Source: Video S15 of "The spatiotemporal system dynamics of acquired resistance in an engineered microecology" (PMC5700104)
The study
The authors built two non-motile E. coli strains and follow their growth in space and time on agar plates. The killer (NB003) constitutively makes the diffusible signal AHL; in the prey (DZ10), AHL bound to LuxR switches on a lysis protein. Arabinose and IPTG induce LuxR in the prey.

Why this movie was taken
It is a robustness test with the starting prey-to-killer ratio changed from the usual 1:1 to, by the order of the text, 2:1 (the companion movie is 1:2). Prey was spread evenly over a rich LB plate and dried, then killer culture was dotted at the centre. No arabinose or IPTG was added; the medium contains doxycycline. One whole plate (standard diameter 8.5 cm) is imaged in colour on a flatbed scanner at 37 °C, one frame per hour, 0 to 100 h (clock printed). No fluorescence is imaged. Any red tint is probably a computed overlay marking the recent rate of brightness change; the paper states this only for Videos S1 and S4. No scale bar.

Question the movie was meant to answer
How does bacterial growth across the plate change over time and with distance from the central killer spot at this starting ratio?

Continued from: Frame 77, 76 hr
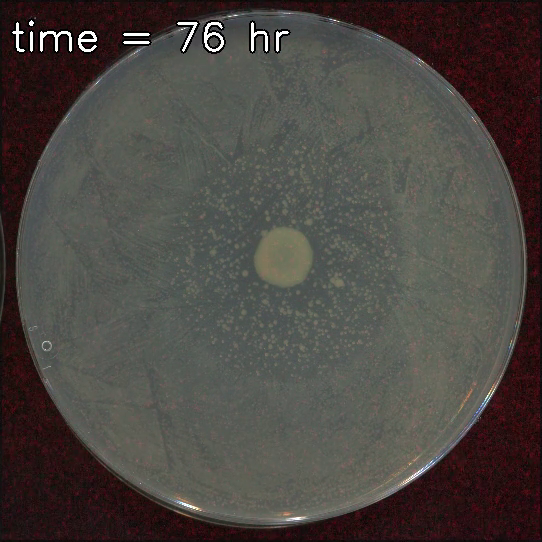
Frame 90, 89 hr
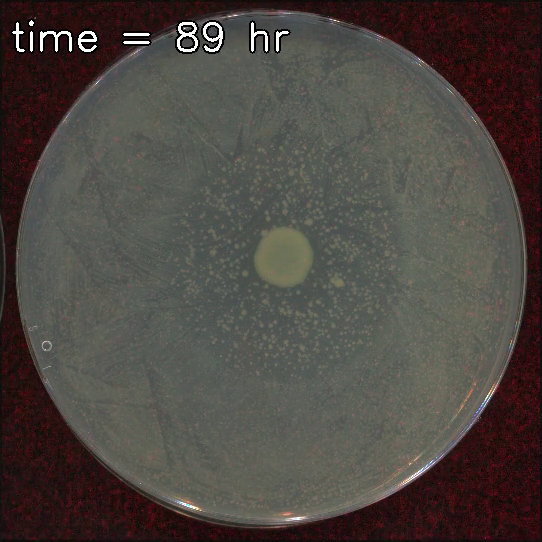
The outer lawn is still gaining, while the halo and killer have settled. Pale specks keep multiplying across the lawn, now on every side, and its brightness passes its earlier maximum. The specks hold their places as they grow, as expected for small colonies of non-motile cells. Resistant prey using dead neighbours' material fits. In other work, subpopulations of ordinary *E. coli* resume growth in LB after a death phase (PMC5155068), which could also contribute, although prey spread alone on the companion plate shows no similar rise.

The killer's faint interior signal has gone by 78 h and does not return. Its disc stays at the same width but pales no further, and after about 82 h it dims slightly. Its late brightening was therefore brief, which fits a small, limited recycling of dead-cell material or a passing change in how the cell layer scatters light.

Halo colonies keep their positions and sizes, and the prey between them still does not recover. In other work AHL's lactone ring opens in alkaline conditions (PMC4029656), and *E. coli* drives LB to about pH 8.5 (PMC7693008), so inhibition may have weakened by now. Even so, spent food would probably prevent regrowth inside the halo.

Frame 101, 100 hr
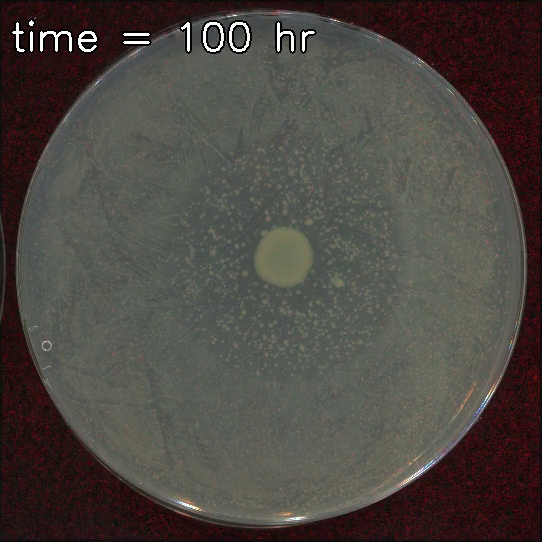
The plate is approaching its endpoint: the killer and halo colonies no longer change, and the outer lawn's late recovery is levelling off. The killer disc keeps its width and even interior, the halo colonies keep their positions and sizes, and the prey between them still has not recovered. The lawn gains only a little more brightness over these 11 hours, with few new specks, so its survivors are probably running out of recycled food too. Scattered light cannot tell living cells from intact dead ones.

At this starting ratio, prey growth depended on distance from the killer: an arrested zone reaching roughly 1.5 cm beyond the disc, later dotted with survivors, and a dense lawn farther out. That lawn was not simply a safe zone. It lost about a fifth of its biomass signal after 29 h and then regrew as fine specks. AHL acting on leaky LuxR, with lysis-resistant prey escaping, still fits best, and the lawn's loss is the strongest sign of lysis, though it could also be killer-dependent death or shrinkage. Nutrient competition probably contributed. Separating these would need a killer unable to make AHL and strain typing of both the halo colonies and the lawn specks.

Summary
Killer and prey cannot swim, so pattern arises from local growth and death and from diffusing molecules. Killer-made AHL should enter prey, bind LuxR and trigger lysis; without inducers, this relies on leaky LuxR. The killer became visible by 8–9 h and prey patches by 13 h, joining into a lawn by 15 h. Prey beside the killer lagged from 14 h. Arrest then spread outward, to about 1 cm beyond the disc by 20 h and roughly 1.5 cm by 26 h, slowing as it went; arrested prey kept its biomass. The outer lawn slowed steadily and peaked at 29 h. It then dimmed, first near the wall and later nearer the halo, losing about a fifth of its biomass signal by 37 h. From 26 h, isolated specks inside the halo became colonies, surged between 36 and 45 h, and stopped by about 52 h. From 50 to 100 h the lawn regrew past its earlier peak as fine specks appeared throughout it. The killer kept an active rim until about 41 h and its disc widened by only about 1.3 mm between 18 and 100 h. Leaky AHL–LuxR killing with resistant survivors fits best, but lysis was not shown directly.

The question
The movie answers the descriptive question clearly: at this ratio, prey growth depends strongly on distance from the killer and on time. Far prey builds a dense lawn, partly loses it, and regrows. Near prey slows progressively outward (18 to 26 h), then the zone fills with separate colonies (37 to 50 h) while the prey between them hardly recovers. The tint must be read with care: it follows growth until 29 h, but the rings at 33–35 h mark dimming lawn. The mechanism is answered only partly. Late colony growth shows that usable food remained, and the lawn's loss is absent from the paper's prey-alone plate, so both favour killer-dependent inhibition over starvation alone. There is no AHL-deficient killer, strain marker or direct measure of lysis. The other changed-ratio plate shows the same sequence of halo, lawn dimming, halo colonies and late specks, which supports robustness to the starting ratio.

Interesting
1. Halo colonies appear first near the killer (half-grown by about 37 h, against 42 h near the halo's edge) and are slightly brighter there. Early killing may select resistant prey and free food for them. I am confident of the order and moderately so of prey identity, since late colonies also appear on the paper's plate with AHL and no killer. Restreak colonies beside fresh killer, type the strain, and sequence *luxR* and the lysis gene.

2. The outer lawn dims from 30 to 37 h, starting farthest from the killer, and dense and sparse patches lose about the same fraction. On another of the paper's killer–prey plates a ring of dimming instead travels outward from the killer. AHL may already have reached the lawn here, with starvation setting when cells lyse. I am sure of the loss, unsure of its cause. Count living cells and released cell contents across the lawn at 28 and 36 h, with and without an AHL-making killer.

3. Between 50 and 100 h, fine specks multiply across the lawn, first on the right and then everywhere, about 175 to 650 countable in the outer lawn. They could be resistant prey recycling dead cells, or late survivors of ageing culture. I am fairly confident that this is growth, because the halo does not brighten and prey alone does not do this. Compare AHL resistance of specks and neighbouring lawn.

